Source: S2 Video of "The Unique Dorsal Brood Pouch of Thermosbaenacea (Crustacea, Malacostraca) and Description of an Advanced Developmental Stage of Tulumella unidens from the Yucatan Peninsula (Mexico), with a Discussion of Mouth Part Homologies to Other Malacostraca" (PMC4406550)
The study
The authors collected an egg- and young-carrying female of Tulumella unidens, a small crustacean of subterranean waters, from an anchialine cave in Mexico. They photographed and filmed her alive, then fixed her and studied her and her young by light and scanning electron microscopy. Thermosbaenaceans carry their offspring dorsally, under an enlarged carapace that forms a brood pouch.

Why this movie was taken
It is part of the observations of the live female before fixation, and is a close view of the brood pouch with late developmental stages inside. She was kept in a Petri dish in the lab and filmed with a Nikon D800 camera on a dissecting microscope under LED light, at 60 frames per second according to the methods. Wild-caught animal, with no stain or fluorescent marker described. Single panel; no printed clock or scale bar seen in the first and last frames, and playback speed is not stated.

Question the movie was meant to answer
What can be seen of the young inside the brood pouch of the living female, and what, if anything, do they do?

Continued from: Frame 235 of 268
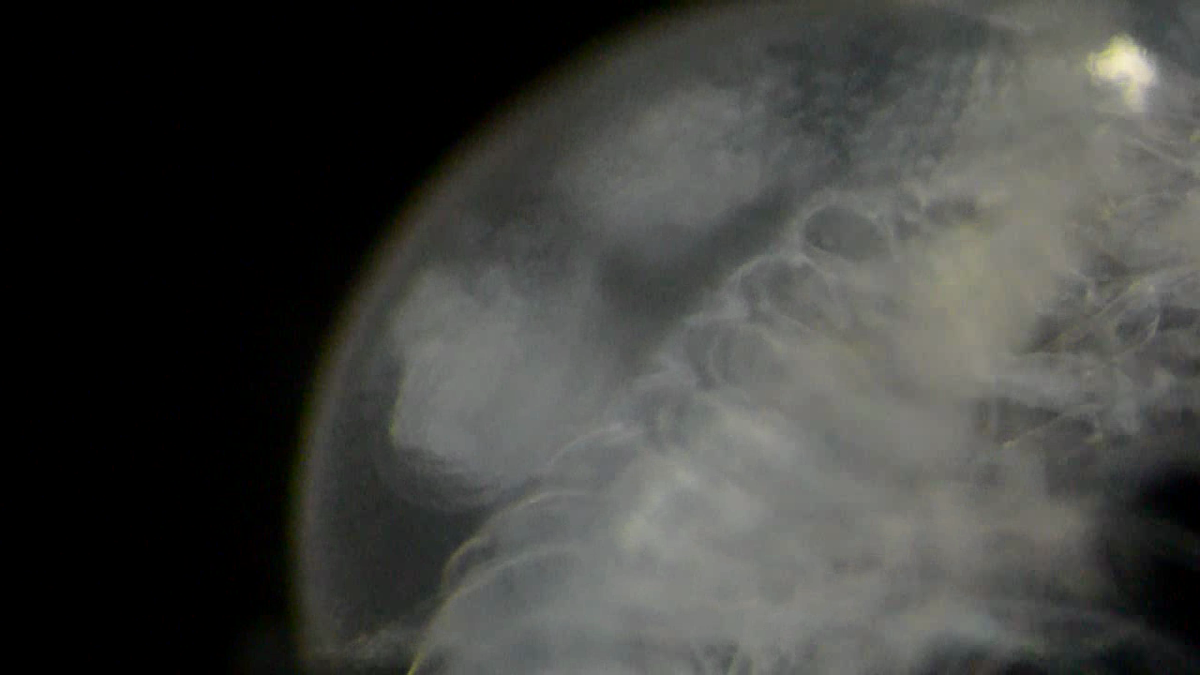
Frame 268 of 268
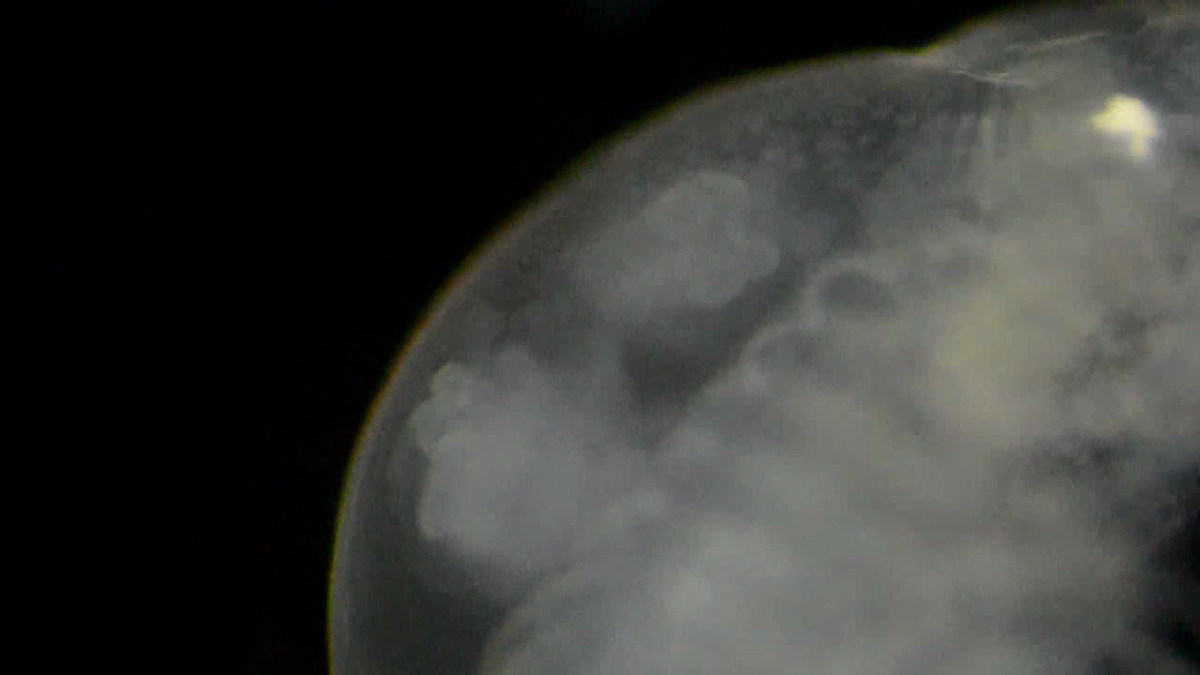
The mother sinks back in two steps, one midway and a faster one at the end. The rear of her pouch drops more than her head end, adding a few degrees of the same tilt, with a slight forward drift in between. Her limbs blur, but the region beneath her still alternates between frames, so beating probably continues; it cannot be linked to these shifts.

Both young ride with her. As focus climbs toward the dome, the rear one's knobbly end and the compact one's lobes reappear much as before, which suggests lasting anatomy, probably folded limbs, body regions or lobes of yolk. Faint rounded contours also show between them, perhaps parts of the rear one, another offspring or an egg membrane, and fade by the end.

Across the movie, the pouch stays inflated and carries its brood while she moves. The rear young's earlier unbending remains the only movement within the pouch that her motion and focus do not explain, and it is probably its own flexion. The compact young shows none, but at 60 frames per second this covers only about four and a half seconds, so occasional twitches could be missed.

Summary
The mother shelters her young in water between her back and an enlarged carapace fold, outside her body cavity. In related species, epipods beating beneath the carapace are thought to ventilate this space.

Assuming 60 frames per second at real speed, the movie lasts about 4.5 s. The dome begins inflated over at least two offspring. The mother then tilts, head end rising, most quickly in the first 1.6 s, reaching roughly 34° by the end. Near 1.0 to 1.2 s the rear young partly unbends within the pouch, then appears to curl again by about 1.7 s. Three successive jerks near 1.6 s displace mother and brood together and partly rebound, through her own push, dish handling or perhaps skipped frames. Her mouthparts or front limbs beat fast, switching position about every other frame, most clearly from about 1.7 s on. The rear carapace edge, with a frosted fringe spanning the gap to her trunk, stands clear near 3.3 s. Jointed limbs show beneath her between about 3.4 and 3.9 s, though they cannot be shown to cause the tilt. She sinks back slightly by 4.5 s. Throughout, the carapace moves as a stiff shell.

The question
The living carapace is transparent enough to show at least two separate young, one compact and one more irregular (frames 1, 97 and 99). The rear one has a knobbly end and the compact one distinct lobes, clearest in frame 268, with finger-like projections on the rear one between frames 167 and 201. These suggest formed appendages, consistent with late stages, but no eye or single limb can be identified with certainty. Companion films of a brooding female show about eight or more pale bodies, so this close view probably leaves most of a brood out of focus or hidden.

The rear young probably moves on its own. Between frames 60 and 70 its lower body shifts by about 5% of the pouch length while its knobbly end, the carapace and the compact young hardly move, and the rim stays in focus; a slender trunk then becomes visible (frames 68 to 84), and by frame 105 the body is rounded again. A newly released young in another film of the study likewise straightens and curls a slender trunk behind a dense front body. A passive swing during the mother's lift, or overlap of two young, is less likely but possible. The compact young does nothing demonstrable, and most other outline changes follow focus and viewing angle.

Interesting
The mother's ventral beat has a period of about two frames, near 30 strokes per second at real speed (clearest in frames 134 to 167). I am confident that the appendages alternate, but not of their true rate, since two samples per stroke invite aliasing, nor that they ventilate the pouch. Filming at several hundred frames per second with drifting particles would test both.

The young show no visible lag behind the carapace during abrupt shifts (frames 97 to 99), yet one can change posture, so they are probably not tightly wedged. Water moving with the pouch, or attachment at one end, would fit. High-speed filming of gently tapped females, then sectioning for attachments, would help.

The fringe at the rear margin (frames 184 to 204) is probably part of the marginal spines that another film of the study is described as showing, a barrier that could retain young while passing water. Dye released inside the pouch would show whether it leaks there.

The carapace near the notch shows a fine mesh and short striations (frames 97, 201 and 268), perhaps epidermis used for gas or ion exchange and muscle anchoring the fold. Confidence is low, because their depth is uncertain. Electron microscopy and actin staining would help.

A dense, bright body ahead of the notch moves with the mother throughout, fully in view from frame 98. It recurs in the head in the companion films, so it belongs to her, perhaps a mineral or gut deposit; its composition is a guess. Polarized light and X-ray elemental analysis could identify it.

